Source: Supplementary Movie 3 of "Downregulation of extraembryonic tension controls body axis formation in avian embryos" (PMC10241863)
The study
The early chick embryo lies on the vitelline membrane, the protein sheet that encloses the yolk. The authors measure the mechanics of this membrane, alter its tension in cultured embryos and in eggs, and examine what happens to embryo shape.

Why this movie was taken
It shows one embryo in the filter sandwich (SW) condition. At about day 1.5 of incubation, an embryo held on holed filter paper is given a second holed filter paper on its ventral side, which restricts movement and stretching of the membrane and extraembryonic tissues. Companion movies show a single-filter control and another SW embryo. Greyscale light microscopy without a fluorescent marker; heated stage, 5x objective, several tiles stitched together (tile seams are visible). Anterior is to the left. Filming starts about 0.5 h after the second filter was placed. The printed clock runs from 0 to about 21 h; 31 frames. Scale bar 500 µm.

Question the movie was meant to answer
How do the body axis and surrounding tissue change over time in an embryo cultured in the filter sandwich?

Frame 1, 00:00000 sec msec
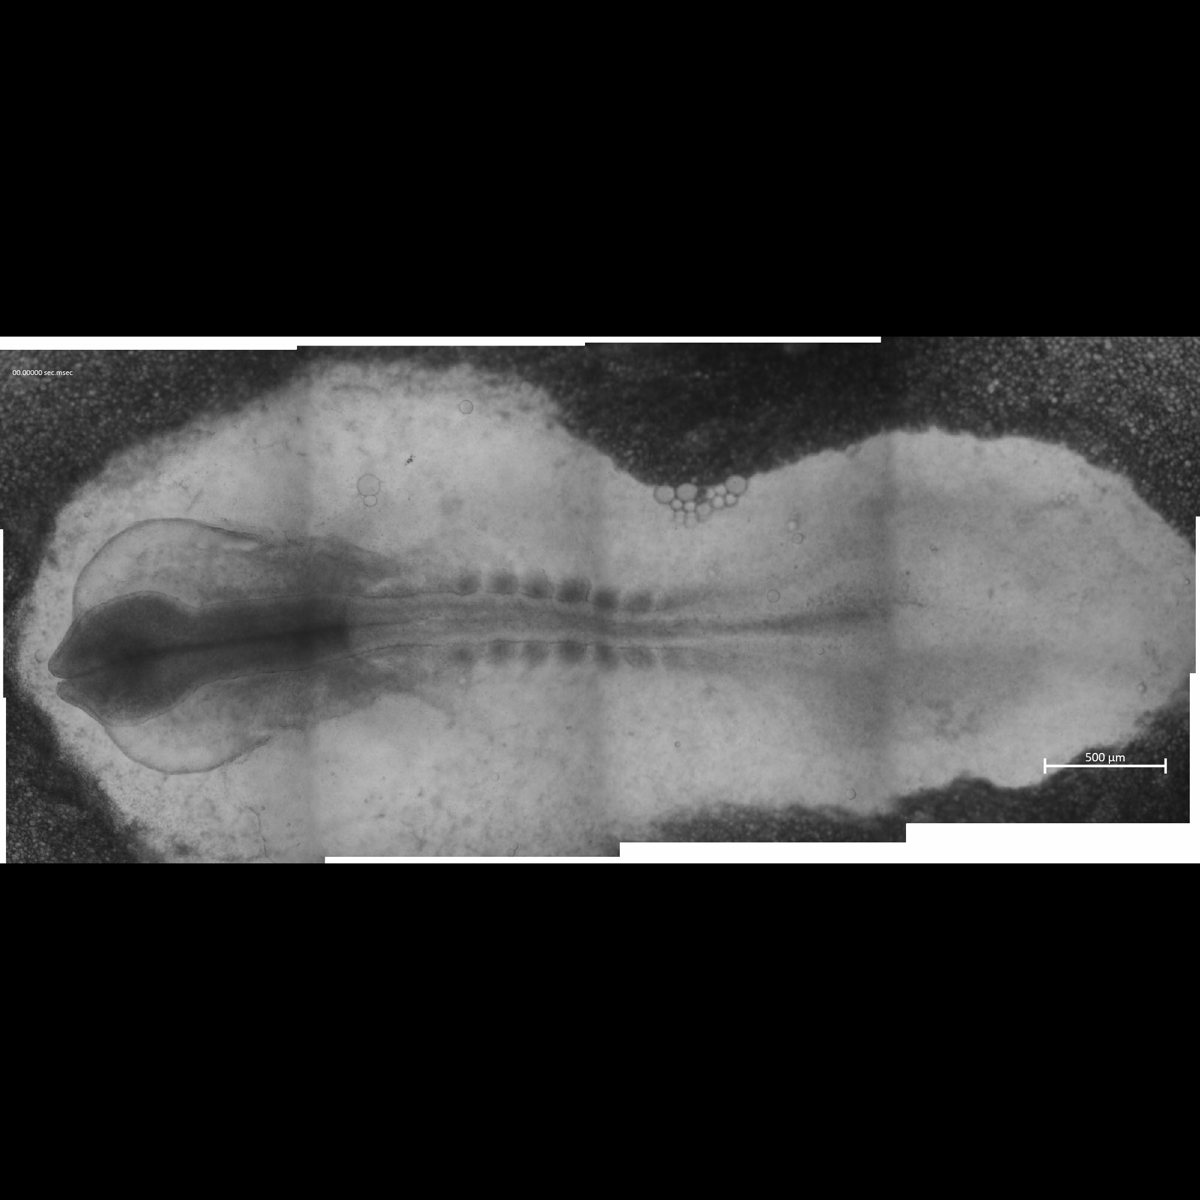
This is a chick embryo at roughly the six- to seven-somite stage, lying as a nearly flat sheet on the vitelline membrane. Its translucent area pellucida is ringed by the yolk-laden cells of the area opaca, whose density makes the contrast at the border. At this age the body is built from head to tail: the neural folds rise and fuse into a tube, presomitic mesoderm buds off paired somites, and progenitors around the regressing node and streak extend the axis. In culture and in the egg, the blastoderm's margin crawls outward on the membrane, so the embryo normally develops on a stretched, moving substrate. The second filter restricts that movement, testing whether the axis keeps its shape when membrane and extraembryonic tissue cannot stretch freely.

Half an hour into the restraint, the axis is still straight and well ordered. The thick head neuroepithelium widens at the forebrain, probably the start of the optic vesicles, and a notch at its tip suggests the anterior neuropore is still open. The curved outlines flanking the head are probably the amniocardiac vesicles, coelomic spaces beside the future heart. Compact somites face each other across the neural tissue, which grades posteriorly into unsegmented mesoderm and streak. The area pellucida is pinched inward on one flank beside the somites, yet the axis there is not visibly bent.

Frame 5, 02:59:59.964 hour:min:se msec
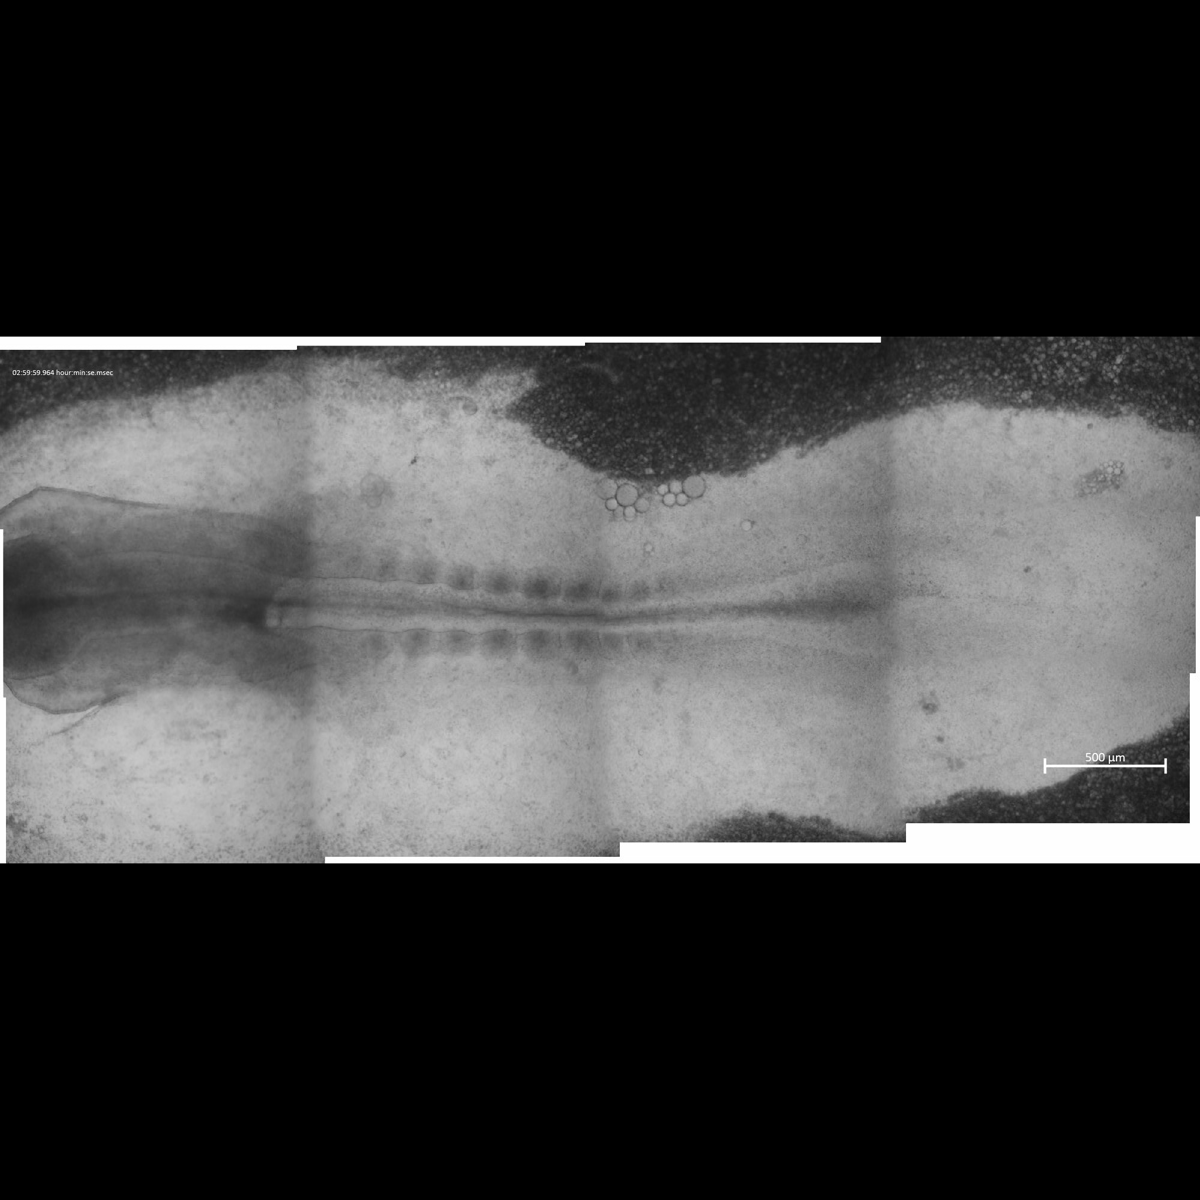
The embryo is lengthening at both ends despite the second filter. The head advances out of view, its forebrain bulge still visible, and the somites follow by roughly 350 µm. The tail end of the streak slips slightly headward in the first 45 minutes, then travels about 100 µm tailward. The area pellucida also lengthens, its margin passing out of view at both ends, so the restraint has not stopped extraembryonic spreading; tissue relaxation after handling could contribute, especially as the head moves fastest in the first 45 minutes.

Presomitic mesoderm has added about two somites, near the 90 minutes per pair known in chick (PMC1933423). Older somites are also spaced slightly farther apart, so the existing trunk is stretching or growing lengthwise, besides adding segments. The sharp edge behind the head, probably the anterior intestinal portal where foregut opens, moves forward with the trunk. The tissue outlines flanking the head narrow, and a crease appears beside them, perhaps membrane folding under uneven tension. The axis remains straight, although the flank is still pinched.

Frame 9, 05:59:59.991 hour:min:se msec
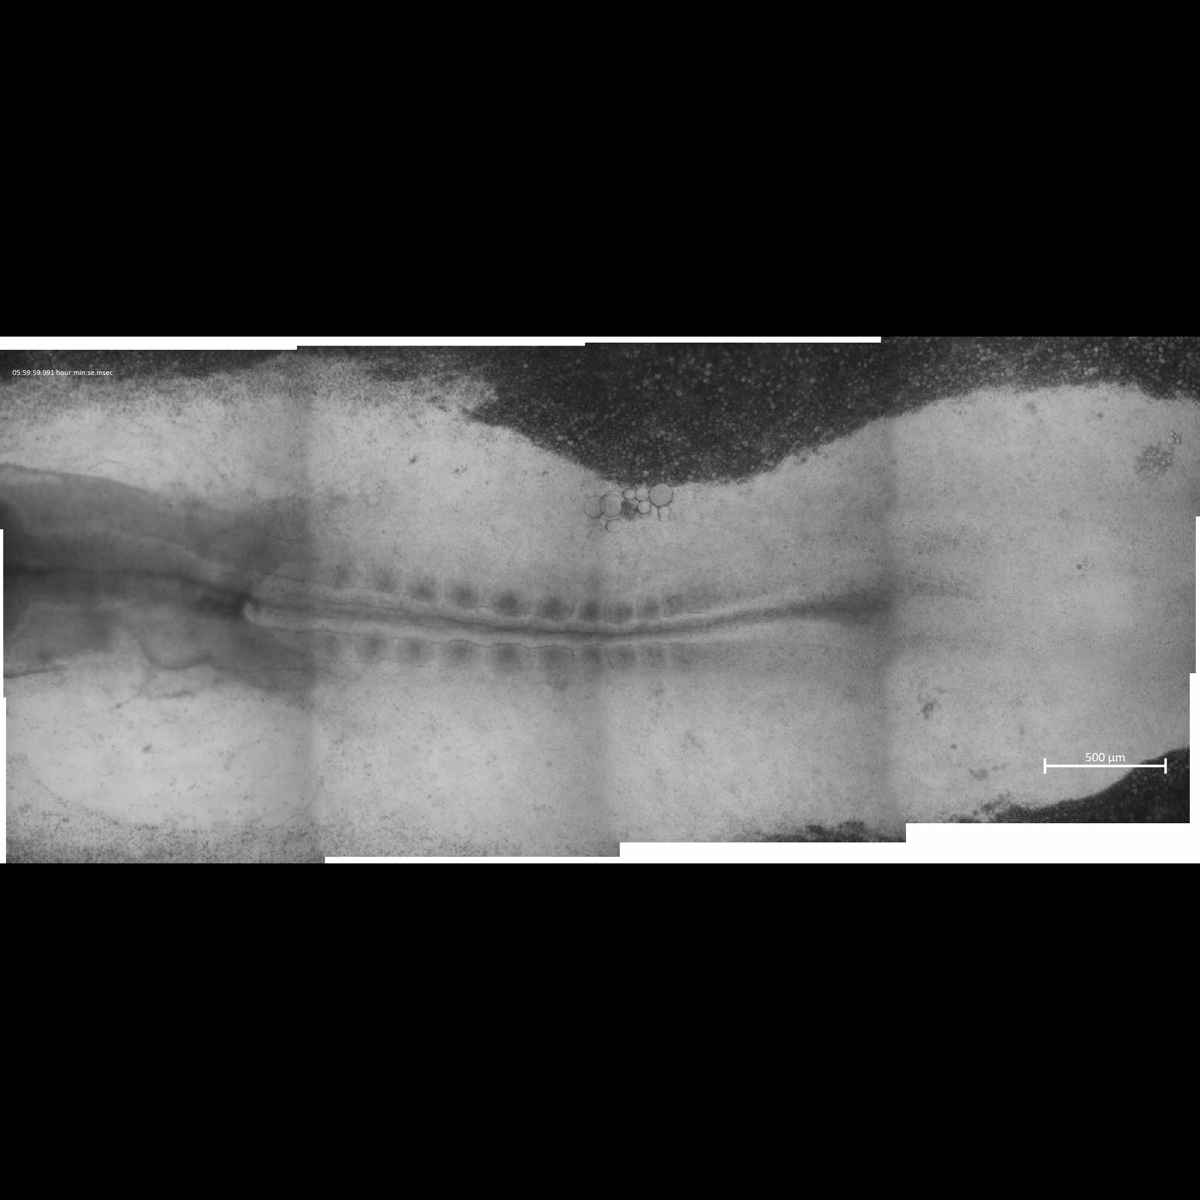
The axis has begun to bow while it keeps elongating. The head end swings toward the pinched flank and the mid-trunk shifts roughly 60–80 µm away from it, turning a nearly straight midline into a shallow curve. Somites keep forming, about one or two more pairs, and older ones again lie farther apart. The front somites still advance about 200 µm headward, slower than before, while the streak's tail end travels about 125 µm tailward without moving sideways. The distance from mid-trunk to tail therefore grows by some 230 µm. Because the tail is free to extend, buckling between two fixed ends is not a full explanation; resistance ahead of the slowing trunk or uneven pull from the asymmetric margin could each contribute.

The posterior area pellucida widens as its border retreats on both sides, but the inward bulge of area opaca holds its place, so release is uneven. The presumed intestinal portal advances only about 100 µm and nearly stalls. The somites gain on it, as expected if the foregut is lengthening tailward. Just ahead of the portal, a rounded swelling begins to protrude on the side opposite the pinch. It is probably the heart tube, which in chick bends ventrally and turns to the right from about this stage (PMC4129494); both companion embryos show the heart on this same side.

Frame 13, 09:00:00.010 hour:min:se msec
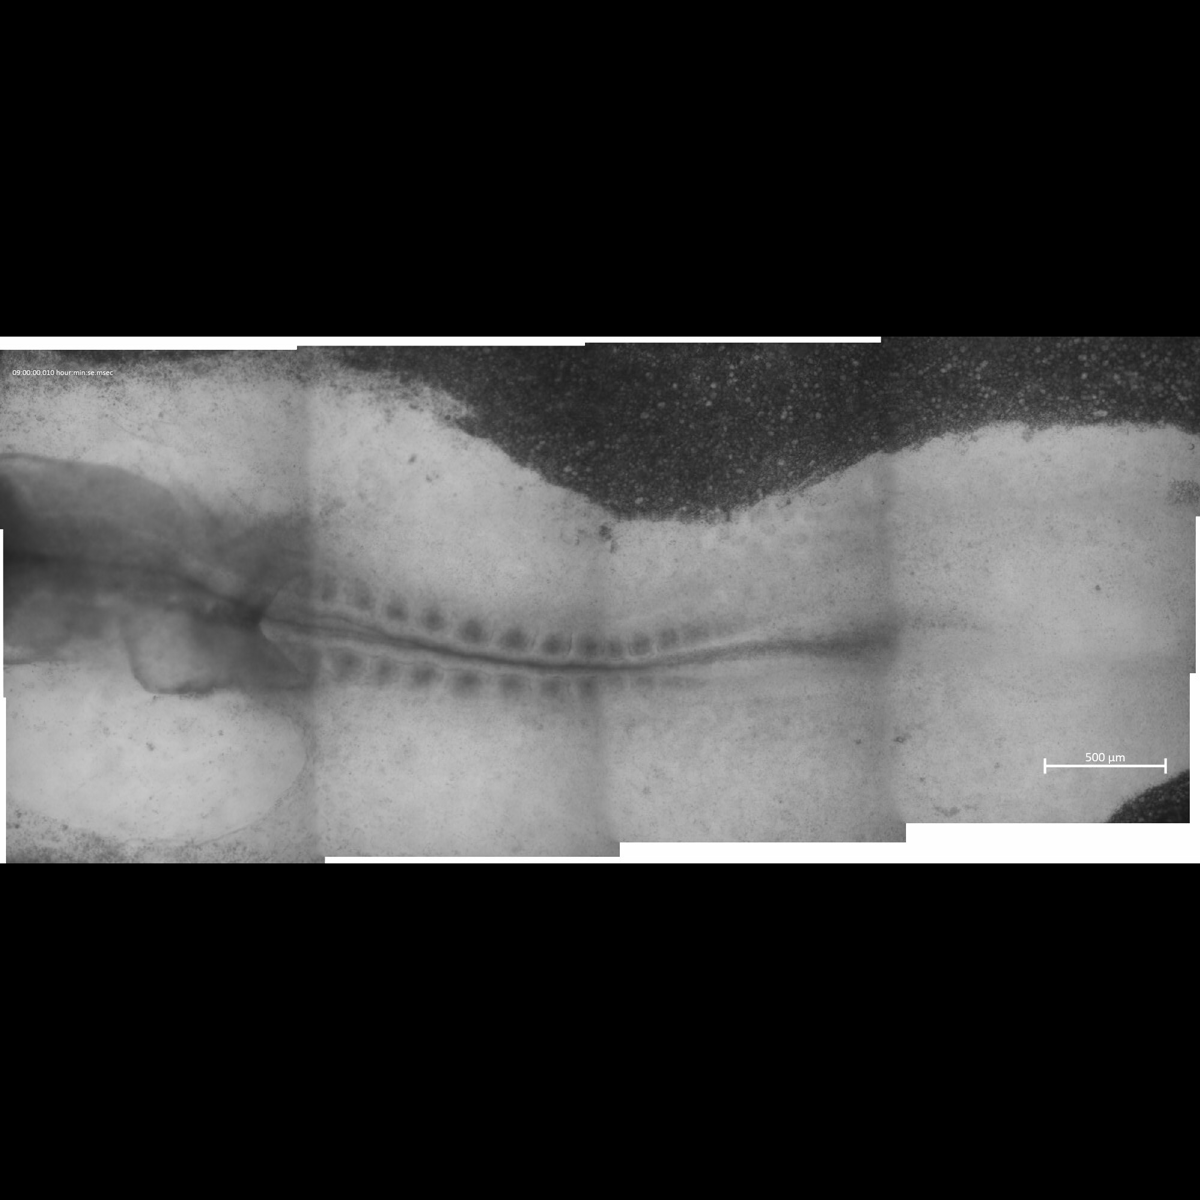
The bow is deepening because the trunk and tail are being carried sideways while the head is held or swings slightly the other way. Mid-trunk and streak end move about 110–130 µm away from the pinched flank, mostly in the last 90 minutes. The area opaca bulge travels with them, keeping its distance from the axis, as the opposite posterior border recedes. The whole posterior sheet is shifting, which points to uneven extraembryonic pull. The bend now concentrates where head meets trunk.

Lengthwise compression probably adds to it. About two more somite pairs form, and somites slide 100–180 µm headward, the mid-trunk ones farthest, while the presumed intestinal portal reverses roughly 50 µm tailward, consistent with foregut lengthening. Older somites are thus caught between an advancing trunk and a head that yields little, and now sit about a tenth closer together. The tail end of the streak stops extending by about 8 h and then edges back. The swelling beside the foregut, on the side opposite the pinch, has grown into a rounded pouch with a distinct wall, probably the looping heart; the earlier crease persists as a separate line nearer the forebrain.

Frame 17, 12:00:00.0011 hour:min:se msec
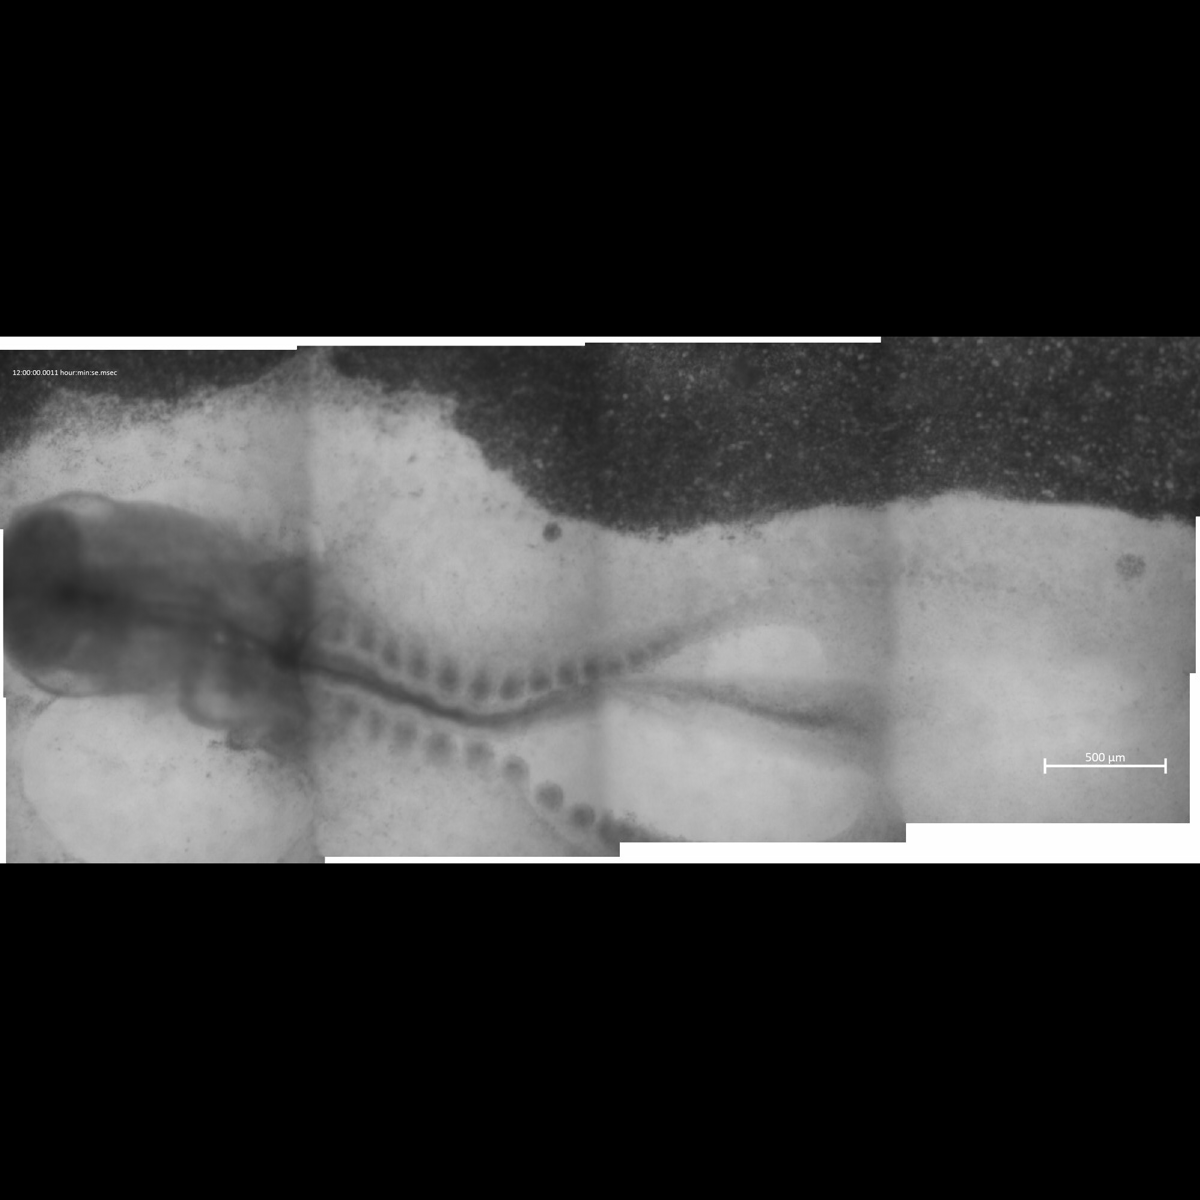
The posterior body is coming apart along its midline. The mesoderm separates from the central neural tissue just behind the formed somites: pale slivers beside the midline widen by about 10.5 h into a rounded opening on each side. The one opposite the pinched flank then outgrows the other, reaching more than 1 mm long and spreading one somite row some 400 µm from the neural tissue. Its somites stay discrete, so cohesion between tissues fails before cohesion within them. Rounded, widening gaps suggest sideways tension, though whether they pierce every layer is unclear.

Meanwhile the trunk shortens and kinks. The head retreats tailward into view as the streak end moves about 160 µm headward and 400 µm sideways. Somites crowd on both sides of the neural tube, by about a quarter on the concave side and less on the convex side, where the row beside the gap is instead being pulled apart. Bending alone would spread the convex side, so the converging ends make lengthwise compression likely, probably combined with uneven pull as the area opaca moves inward with the shifting sheet. The pouch beside the foregut now has a thick, curved wall, as a looping heart would.

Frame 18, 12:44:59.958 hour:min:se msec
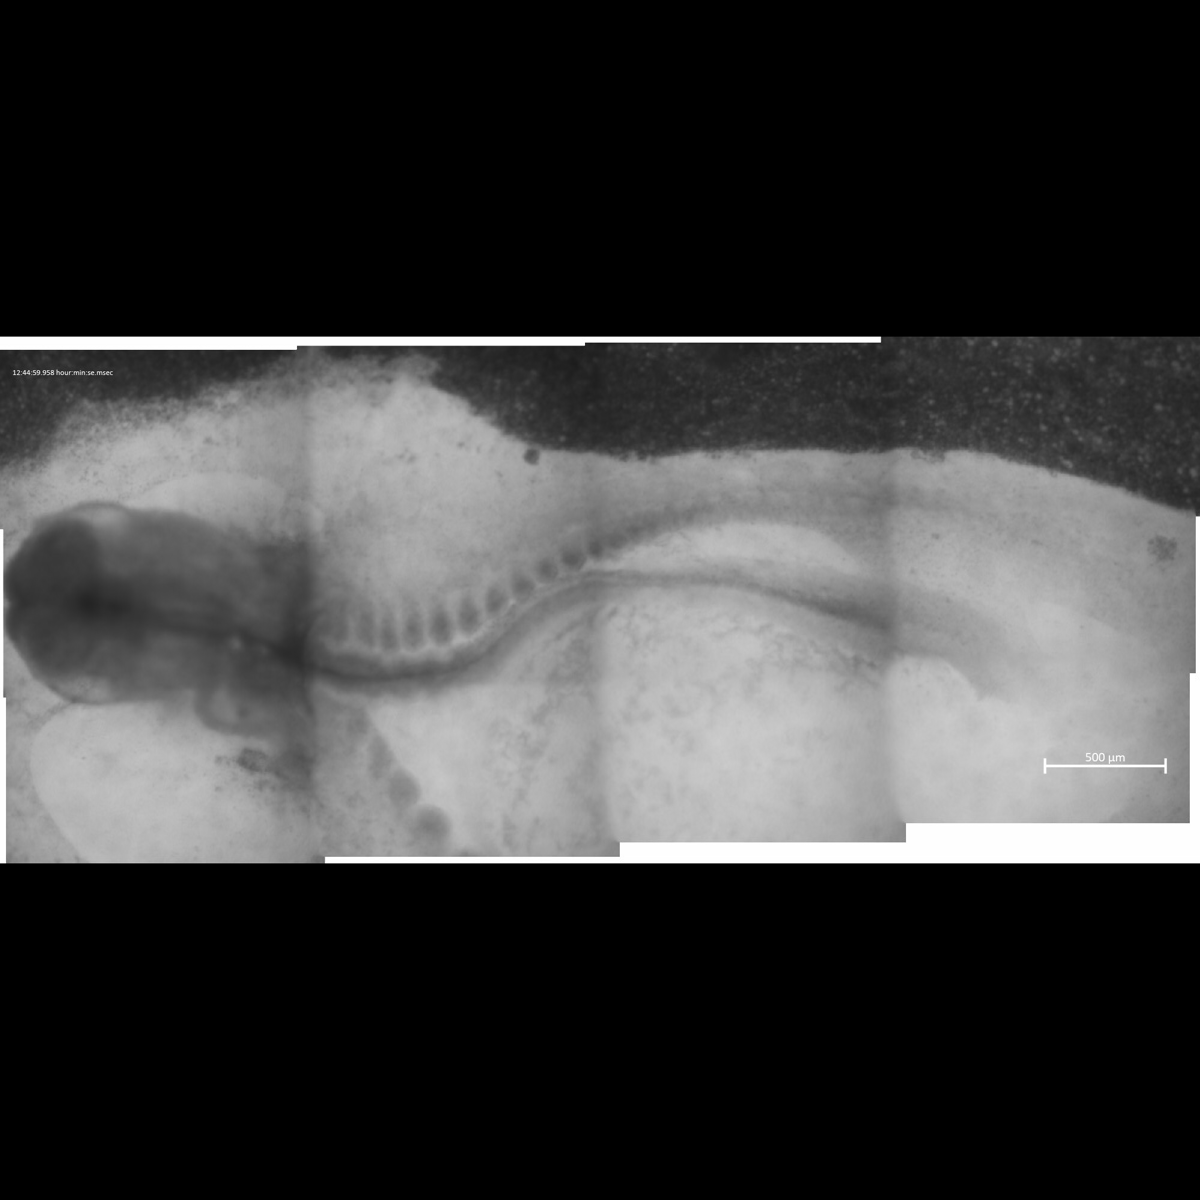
The separation opposite the pinched flank has run away into a long tear, and the remaining body springs the other way. In 45 minutes the gap extends headward from behind the somites almost to the head-trunk junction, and also tailward. The somite row on that side is peeled from the neural tube and swings outward, though its visible somites remain discrete. Fine mesh within the gap suggests some thin tissue or matrix still spans it.

The head barely moves, but posterior neural tissue shifts roughly 400 µm toward the pinched flank, carrying the other somite row with it. The area opaca bulge retreats about 300 µm and flattens, and the tail end extends again. Such fast recoil points to stored sideways tension: once one side fails, the intact flank pulls unopposed. That strengthens uneven pull as a cause of the earlier bowing. The trunk does not straighten; its bend shifts headward, close to the held head. The smaller gap on the pinched side lengthens without widening.

